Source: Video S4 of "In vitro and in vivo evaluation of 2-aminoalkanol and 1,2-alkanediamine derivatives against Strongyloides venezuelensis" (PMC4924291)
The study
The authors synthesise sphingosine-related aminoalcohols and diamines and test them on cultured infective third-stage larvae (L3) of the parasitic nematode Strongyloides venezuelensis, on a mouse macrophage line for toxicity, and in infected mice.

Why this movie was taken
It is part of the larval motility record for aminoalcohol 6 (2-(butylamino)hexadecan-1-ol), here 24 h after treatment; companion movies cover 48 and 72 h. About 100 L3 per well were kept at 28 °C in water, alone or with compound (1, 10, 35, 70 or 350 µM), and filmed on an inverted light microscope after 2 min of stimulation with natural light. No fluorescent marker is described; the thin, elongated bodies are larvae. The file is edited with printed labels: it opens with a title card and "Untreated", and its last frame is labelled "350 µM Aminoalcohol 6"; which doses come between is not known from these two frames. The dark first and last frames may be fades. Playback speed, frame interval and scale are not stated.

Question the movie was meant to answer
Does larval motility at 24 h differ between untreated larvae and larvae exposed to aminoalcohol 6, and does it depend on dose?

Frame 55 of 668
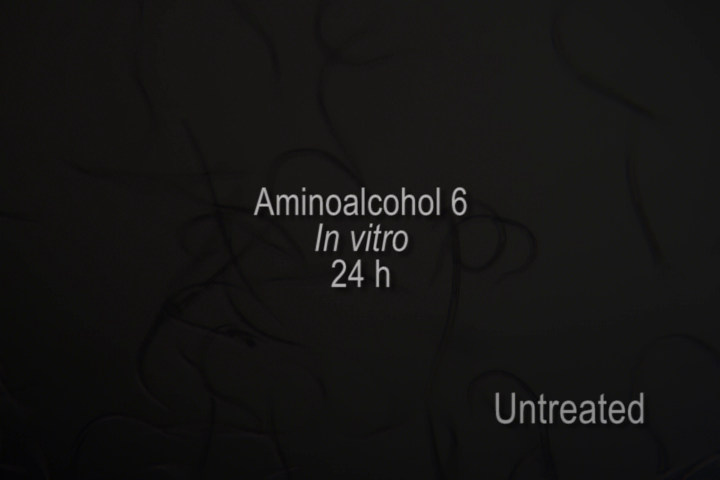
These are infective third-stage larvae of *Strongyloides venezuelensis*, the stage that waits in the environment and penetrates a rodent's skin. In this genus, such larvae do not feed and live on stored lipid. A flexible collagen cuticle encloses a pressurised body cavity, and the body-wall muscle runs only lengthwise. In nematodes generally, motor neurons excite muscle on one side with acetylcholine while GABA relaxes the other, so the body bends in travelling waves. Swimming therefore needs working nerves, muscle, energy supply and membranes, and light is used here to rouse resting larvae.

The experiment asks whether 24 h in aminoalcohol 6 stops that movement, and at what dose. Its long alkyl chain and amino-alcohol head resemble sphingosine, so it could probably insert into membranes or disturb sphingolipid metabolism, but motility cannot tell these apart, nor by itself separate paralysis from death.

The untreated larvae set the baseline. Several hold deep curves or near-closed loops, others are gently bent, and some cross in a loose tangle. This variety fits larvae caught at different phases of active bending, unlike a uniformly straight, rigid population. A single frame dimmed by the title fade cannot show movement, though, and dead worms can also lie curved, so their motility remains to be seen.

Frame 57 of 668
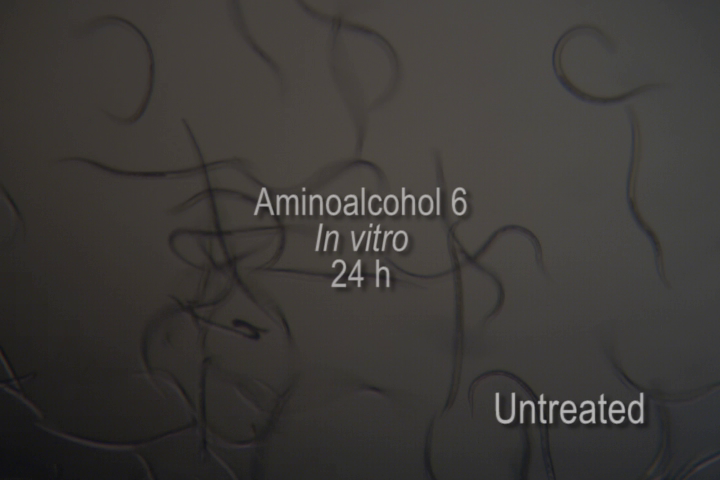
The untreated larvae are actively bending, which supplies the motility the earlier still could not show. Near the upper right, a gently curved larva has drawn one end into a hook. At the upper left, another now makes a deep C, and the near-closed loops right of centre have opened into shallower, S-like bends. Parts of the tangle and a long larva beside those loops stay almost in place, so drift of the whole field cannot explain these changes.

Bends that form and relax differently in each animal fit internally driven contraction: longitudinal muscle probably shortens on one side while the other side lengthens, and the pressurised body helps restore shape. After 24 h in water, nerve, muscle and energy supply, probably from stored lipid, therefore still work in these larvae. The stiller ones may be resting or pinned by neighbours. Without a known frame interval, bending rate cannot be measured, and no treated larvae are available yet for comparison.

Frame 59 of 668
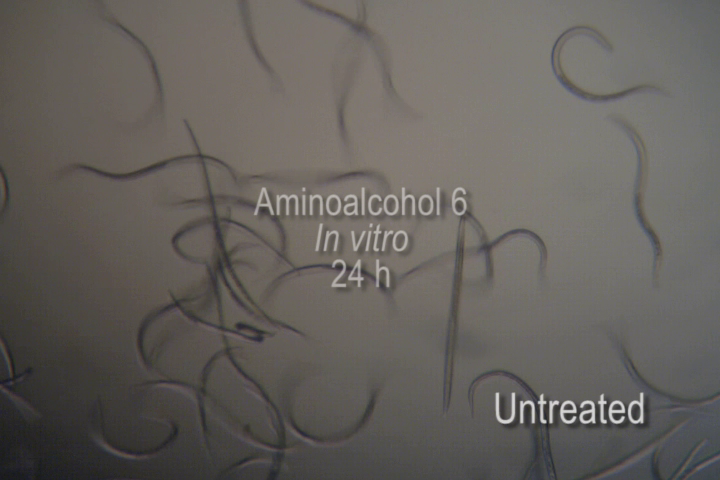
The untreated larvae keep bending vigorously, and whole bodies are reshaped within two frames. The larva that held a deep C has opened into a shallower arc. Below the tangle, the long shallow arc has gone and tightly curved bodies lie there instead, though I cannot be sure which is the same animal. Such large, rapid changes fit swimming strokes, in which contraction probably passes between opposite muscle strips. Some smeared body ends are probably swinging during the exposure, although larvae out of focus would look similar.

Activity is uneven, however. The hooked larva barely changes, its neighbour shifts only slightly, and one larva beside the loops stays needle-straight while nearby bodies move. The hook may be a pause with muscle tone held on one side; the straight animal could be resting, or dead. Treated wells should therefore be judged by the proportion moving, since a few still larvae would not by themselves show a drug effect.

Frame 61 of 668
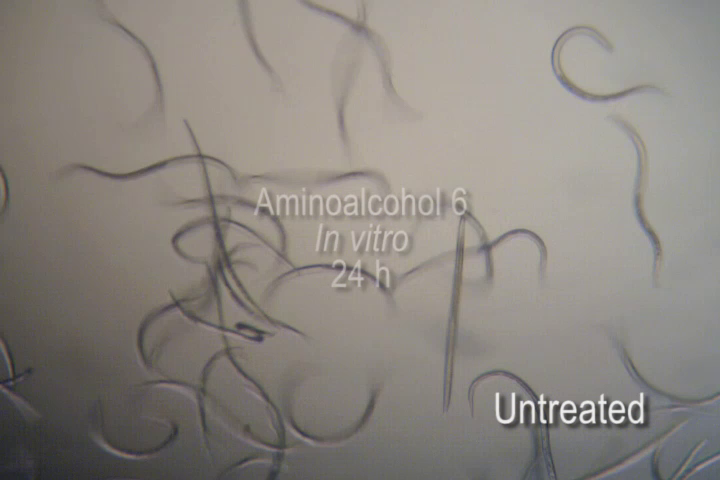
The untreated larvae show no measurable change in posture here. Every body keeps its bend, including those in the tangle that were reshaping just before, and the field only brightens as the title fades.

This is unlikely to be a shared pause. Each larva has its own nervous system and was bending out of step with its neighbours, so all of them stopping at once would be surprising. Even the smeared body ends, which I took as probably swinging, are repeated unchanged. The edited file has most likely duplicated one camera exposure, so this stillness says nothing about muscle tone, fatigue or viability.

It also weakens my earlier description of the reshaping as "rapid": if exposures are held or dropped, two movie frames may span more real time than I assumed. The bending itself still stands as evidence of working nerve and muscle, but stillness in treated wells should be judged over many frames.

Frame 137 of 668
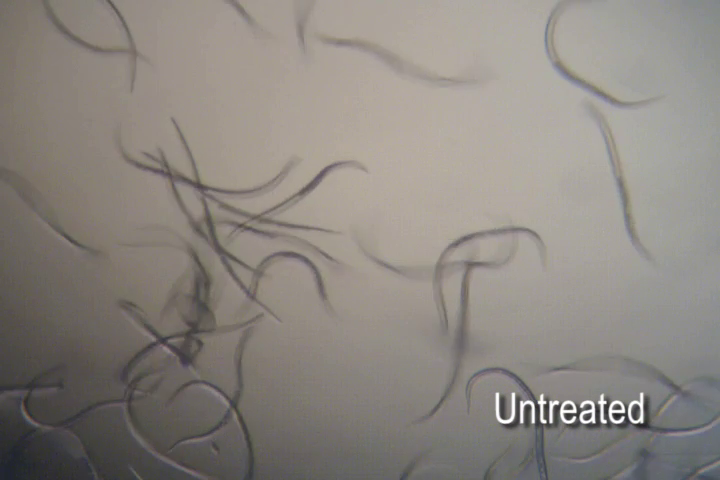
The untreated larvae keep thrashing, and one now shows bending to both sides. The long larva at the right edge bows one way, then the other, repeatedly, and is nearly straight at the end. This reversal is what alternating contraction of dorsal and ventral muscle would produce, one side probably being inhibited while the other shortens. The larva above it, formerly hooked, alternates between a C and an extended, wavy posture. Both stay in about the same place, so their bending yields little net travel, while bodies in the tangle keep rearranging.

The needle-straight larva I thought might be dead has flexed its lower half into a curve, so it is probably alive and had been resting.

Others differ: the hooked larva beside the label keeps its shape throughout, and a straight one in the tangle shifts but scarcely bends. They may be quiescent or dead. The control is therefore mostly active but not uniformly so, and even larvae that pause can resume.

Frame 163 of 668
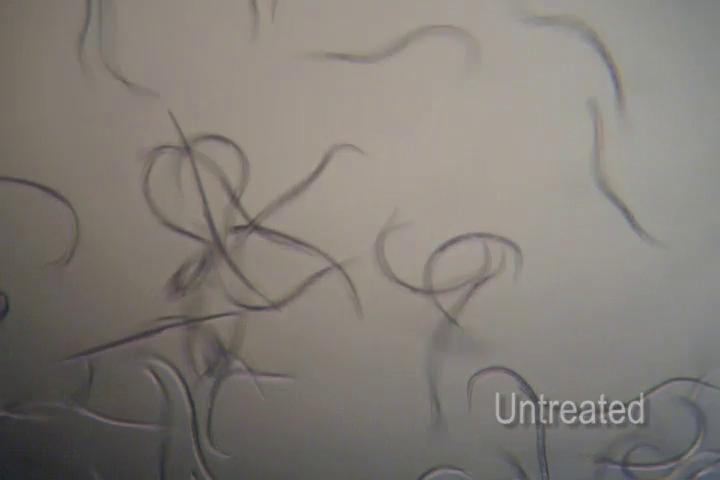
The untreated larvae are still swimming strongly, and a second animal now shows bending to both sides. The upper-right larva, once hooked, holds its C, straightens, then arches the opposite way. The larva below it first crooks its upper end to one side, then straightens, bows deeply to the other and has partly opened that bow by the end. Reversals in separate animals fit contraction alternating between dorsal and ventral muscle, driven by each larva's own motor circuit. The upper-right larva swings from C to opposite arch within about ten movie frames.

The pace varies: the larva at top centre curls into a U, keeps it for a while, then opens into an S-shaped wave. The left-edge larva stays nearly straight before curling into a C, again showing that stillness can be temporary. In the tangle, bodies fold almost double, so the cuticle remains supple. Small dark spots there are probably bodies seen end-on, which suggests bending out of the plane of focus.

The hook beside the label is still motionless and the straight larva in the tangle scarcely flexes, so their viability is unresolved. As the label fades, the control stands as mostly, not wholly, motile.

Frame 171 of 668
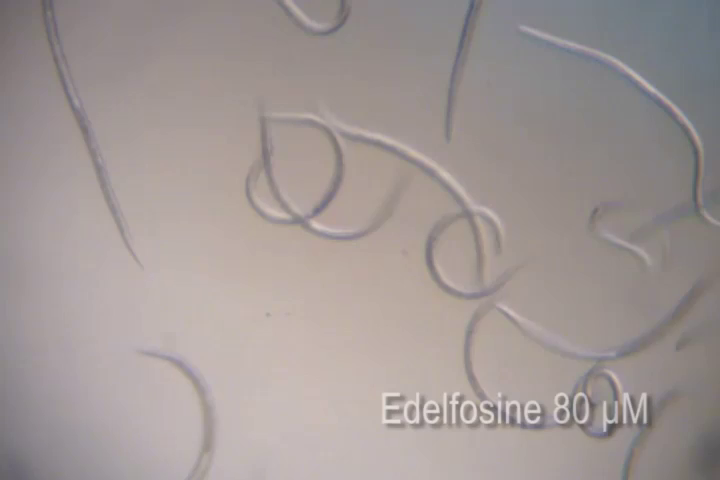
The untreated larvae thrash right up to the end of their clip: the left-edge larva opens its C into a shallow S, the upper-right one reverses its bend, and a body in the tangle rolls into a tight ring. The hook beside the label again holds still and the straight larva in the tangle stays nearly so, but they are exceptions, and the control remains mostly motile.

The next animals are a different population, in 80 µM edelfosine, so this change is not a response unfolding in the same worms. Edelfosine is a synthetic ether-linked lysophospholipid, known in other cells to disturb lipid rafts and mitochondria; in adult schistosomes, which are flatworms and not nematodes, it damages the tegument and impairs motility (PMC4193788). It is probably a reference drug here, amphipathic like aminoalcohol 6.

These larvae lie as coils, loops, arcs and a few long, nearly straight bodies. Such flexed postures argue against uniform rigid straightening, but could reflect swimming, sustained contraction or death in a curl. Their thicker look may be magnification rather than swelling. Motility needs later frames.

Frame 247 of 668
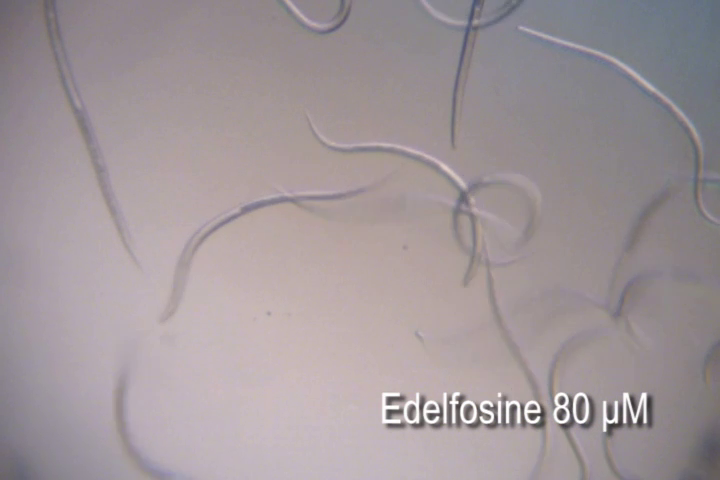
Edelfosine at 80 µM has not abolished swimming: many larvae still bend vigorously, so nerve, muscle and energy supply work in at least these animals. The coil left of centre opens and an emerging body forms a U, straightens and then arches the opposite way. The lower-left larva also reverses its bow, and bodies around the central ring and to the right repeatedly cross and refold. That rules out fixed contraction or death in a curl for these larvae, possibilities I left open earlier.

Others are silent. The long larva at the left, the gently waved one at the upper right and the hook at the top edge hold their shapes throughout. The straight larva beside that hook only shifts slightly, perhaps nudged by a passing body. They could be resting, paralysed or dead, and the control also had still animals, but fewer of them.

This field moves less than the control: about a third of the larval outline changes from one camera exposure to the next, against nearly 60% in untreated larvae, and about a fifth of it never moves, against a few per cent. That would fit partial inhibition, although thicker-looking bodies overlap themselves more, and one field cannot stand for the population. Slow drug entry through the protective cuticle of a non-feeding larva might explain the surviving motility, but this is a guess.

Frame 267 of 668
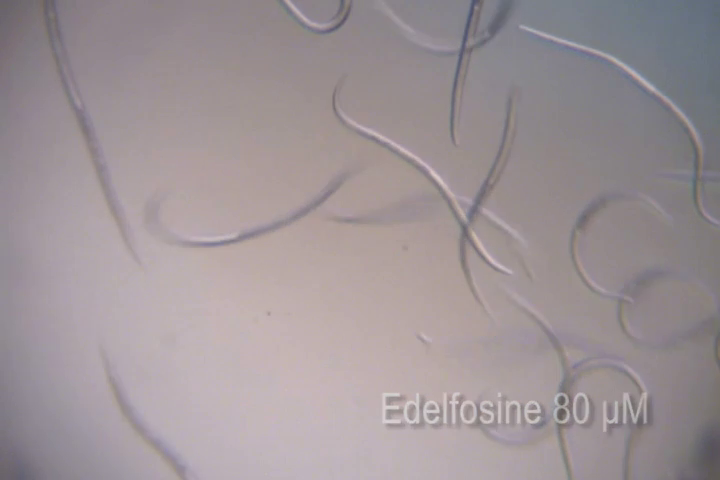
Larvae in edelfosine still produce travelling bends, which need contraction coordinated along the body as well as working muscle. The left-centre larva shows the sequence: it holds its arch, then one end curls the opposite way while the rest stays arched, making an S, and finally most of the body bows in reverse. In *C. elegans*, motor neurons that sense stretch help pass a bend to neighbouring segments; a similar circuit probably works here, though I cannot tell head from tail.

The central ring unrolls into a long, open curve, so its tight coil was not a fixed spasm. The larva crossing it pauses, then straightens into a shallow S. Larvae at the right keep curling into new arcs.

The long left larva, the waved upper-right one and the top hook remain still, and their straight neighbour barely shifts although another body loops across it. As the label fades, this field shows mixed activity, with no general paralysis. It moves less than the control overall, but whether fewer larvae bend or each bends more slowly would need tracking of individuals.

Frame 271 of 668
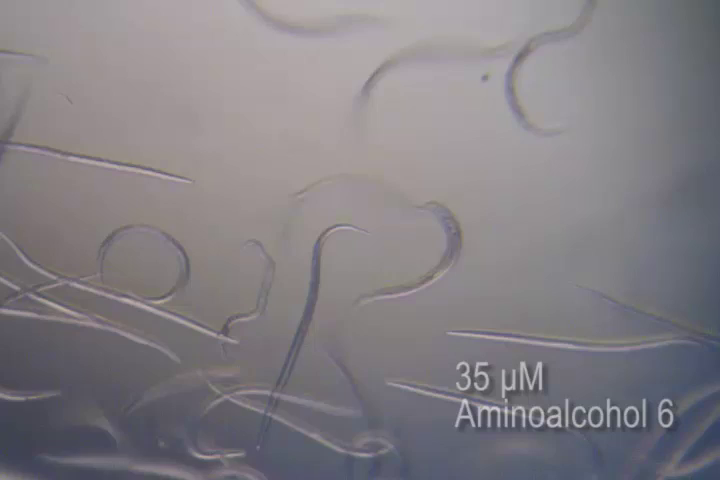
The movie now turns to a separate population, larvae kept 24 h in 35 µM aminoalcohol 6, so the new postures are not a late response of the edelfosine worms. The unchanged postures of those worms as their clip dims are most likely one camera exposure shown twice, so they say nothing about the drug.

Several of the new larvae lie nearly straight, at the left and beside the label, and the dark central one is straight except for a hooked end. Straightness would fit loss of active bending, since internal pressure tends to extend a relaxed body, but resting *Strongyloides* larvae can probably also lie straight. Others form a ring, deep C shapes and S-bends, so straightening is not universal. Faint, smeared arcs near the top and centre could be bodies swinging or out of focus.

The thin, pale body beside the ring bends at sharp angles. A pressurised larva normally curves smoothly, so this one has probably lost turgor, as a dead larva or an empty cuticle. One such body cannot be blamed on the drug, and motility here needs later frames.

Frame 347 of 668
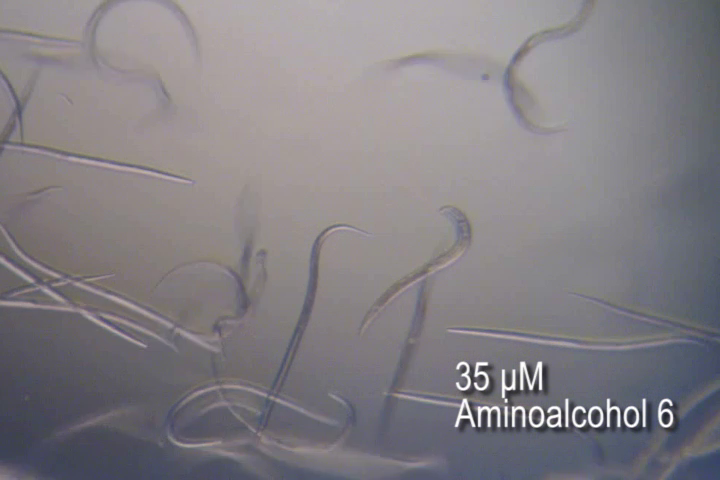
At 35 µM aminoalcohol 6, some larvae still swim after 24 h, so this dose has not blocked nerve, muscle or energy supply in all of them. The ring-shaped larva appears to uncurl, re-form a C, straighten and then curl beside the kinked body. The faint larva near the top alternates between an arch and a shallow S, so that smear was a swinging body.

A substantial group stays inactive: the straight larva at the left, the dark hooked one, the upper-right S and the straight pair at the right keep their shapes even as neighbours thrash. This mixture could mean that larvae differ in drug uptake or sensitivity, but rest would look similar and the control also had still animals.

The granular C-shaped larva slowly swings its free end while its hook stays fixed. That may be weak local contraction or a push from the larva crossing it. The pale body folds as a swimmer meets it, consistent with lost turgor.

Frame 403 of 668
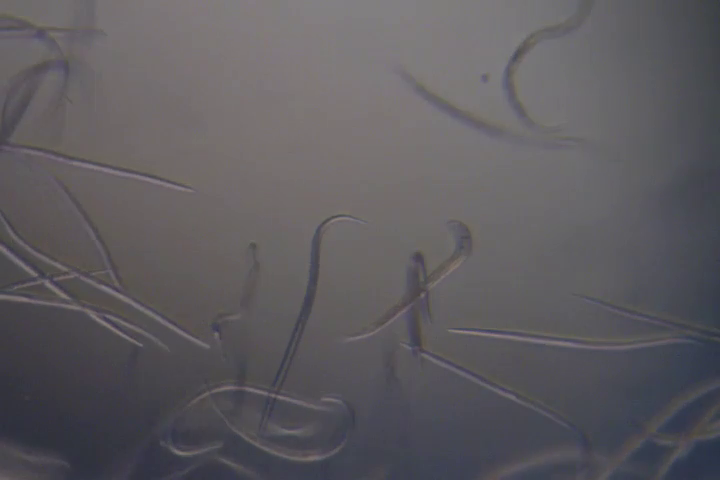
At 35 µM aminoalcohol 6, motility stays split, with some larvae bending strongly while many stay fixed even when swimmers cross them. The larva crossing the granular one lies long and nearly straight at first, then hooks one end and folds almost double. Such a deep bend needs strong one-sided contraction and a supple cuticle, so straightness in this animal did not mean paralysis. The faint larva near the top still switches between arches and shallow waves, and the upper-left one keeps curling.

The dark hooked larva, the upper-right S, the straight pair at the right and the straight group at the left barely change, although another larva slides over that left group. The granular larva's shaft straightens and its hook foreshortens just as its neighbour folds against it, so it was probably pushed or rolled. The straight larva under the fading label also pivots then, for an equally uncertain reason.

Over this clip about 30% of the larval outline changes from one camera exposure to the next, against nearly 60% in the control, and about a fifth of it stays put, against a few per cent. The edelfosine field gave similar values. This fits partial inhibition, but it is one field and not a count of animals.

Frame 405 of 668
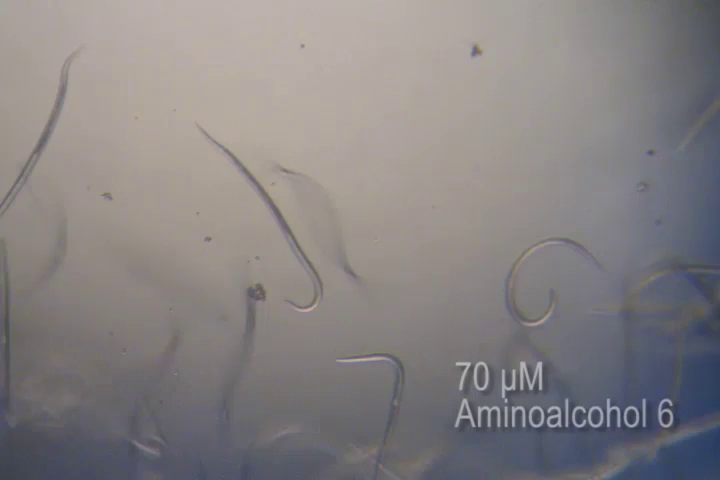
These are new larvae, kept 24 h in 70 µM aminoalcohol 6, twice the previous dose. The changed postures are therefore not a further decline of the 35 µM animals, and motility at this dose still has to be seen.

Several larvae are strongly flexed at one end. The central one is nearly straight except for a tight hook, another near the label bends almost at a right angle, and a third curls into an open ring. Localised hooks could be sustained contraction on one side, a passing swimming bend or a posture kept after death. The hooked larva at 35 µM stayed still, but hooks in the control varied in behaviour, so shape alone cannot decide.

The left-edge larva has a smooth outline and a darker stretch giving way to a clearer one. This may be the boundary between granular intestine and long pharynx, so it need not mean damage. The faint body beside the central larva could be swinging, out of focus or an emptied cuticle.

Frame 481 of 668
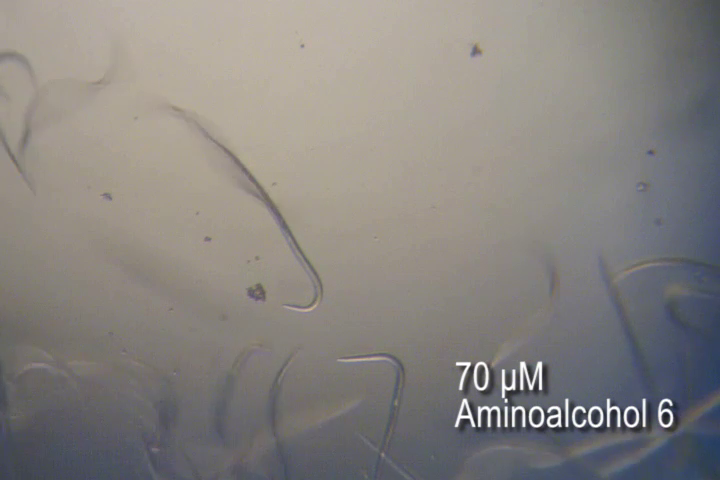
Many larvae still swim after 24 h in 70 µM aminoalcohol 6, so doubling the dose has not brought general paralysis. The left-edge larva, straight at first, arches one end, forms an S, then curls into a deep hook. Its darker and clearer stretches flex together, which supports reading them as normal anatomy. The ring-shaped larva unrolls into an S, curls back into a C and opens again, so its ring was a passing bend. Both sequences need alternating contraction along the body.

The faint body beside the central larva also bends and slides along it, so it is a swimmer out of focus, not the emptied cuticle I considered.

The right-angled larva stays fixed, and the central one relaxes its hook slightly early on, then holds it. Sustained contraction, rest or death could explain these postures. This field looks no less active than the 35 µM one, so it shows no obvious dose effect, though differences in larval density and focus prevent a fair comparison.

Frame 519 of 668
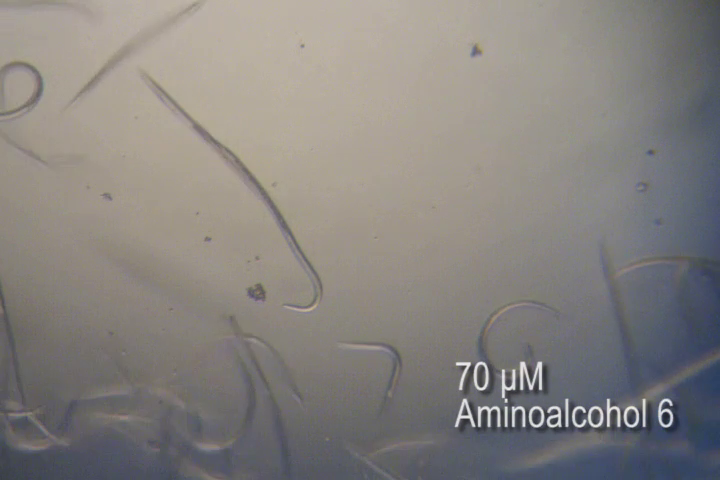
Larvae in 70 µM aminoalcohol 6 are still swimming, and some pause in a held curl between strokes. The larva above the label sweeps from an S-bend into a deep C, then keeps it. The left-edge larva extends, then winds into a ring that it also holds. Earlier rings and curls reopened, so these are probably pauses with muscle tone kept on one side, although spasm cannot be excluded until they uncurl. The faint upper-left swimmer alternates between S, arch and straight, and the crowded larvae at the lower left refold continually, so nerve, muscle and energy supply still work in many animals.

The central larva keeps its hook and shaft unchanged while the swimmer beside it bends across it and finally lies along it. If they touch, contact does not rouse it, but the swimmer has been out of focus and may be passing above or below. The right-angled larva, fixed until now, ends with its lower arm foreshortened. It may have tilted when pushed by a neighbour, or flexed actively, so its viability remains open.

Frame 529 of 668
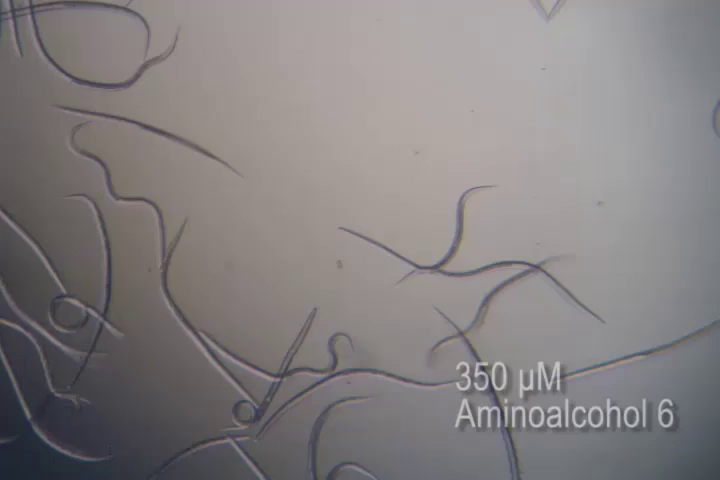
Larvae in 70 µM aminoalcohol 6 swim until their clip ends. The swimmer lying along the central larva lifts one end away into a smooth arch, while the central body keeps its hook, so it still shows no response to a neighbour passing at least very close. The right-angled larva's lower arm lengthens again, then shortens, but its bend stays fixed; this fits passive rocking better than flexion. The left-edge ring never reopens, leaving pause or spasm unresolved.

The next larvae are a separate population, kept 24 h at 350 µM. Most have crisp outlines with little smearing, which would fit stillness or slow bending, but one frame cannot establish either. Several combine long, gently curved shafts with a tight terminal ring or hook, and one near the left has several short-wavelength bends. These could be uneven muscle contraction, loss of coordination or postures kept after death. The frayed-looking ends of two larvae might mean cuticle damage, though overlapping bodies could mimic it. Motility must decide.

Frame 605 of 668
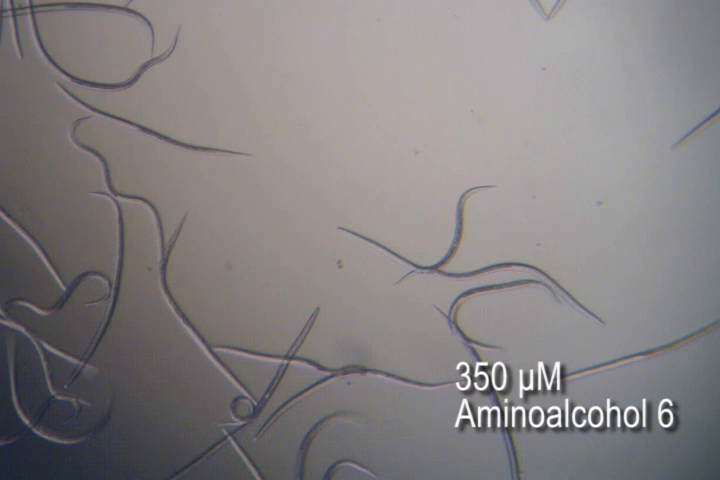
At 350 µM aminoalcohol 6, some larvae are still alive and bending after 24 h, but they bend slowly. The ring-shaped larva at the left holds its coil while its free end flexes, then unrolls into an S with bends to both sides, ruling out fixed spasm or death in a curl. The larva above the label changes from a shallow S to a hook and then a broad arch. The central hook opens late after a long hold, and the larva at the right edge straightens. The upper-left shaft needs some 50 movie frames to turn its arch into a sag; an untreated larva reversed its bend in about ten.

Others barely change: the larva with short waves, the small ring at its far end, the central S-shaped pair and the long body behind the label.

Only about 9% of the larval outline changes from one camera exposure to the next, against 30–40% at 35 and 70 µM and nearly 60% in untreated larvae, and about half of it stays put. The crisp outlines therefore reflect slow as well as absent bending. Weakened motor drive, muscle or energy supply could each cause this, and one field cannot give the fraction of larvae affected.

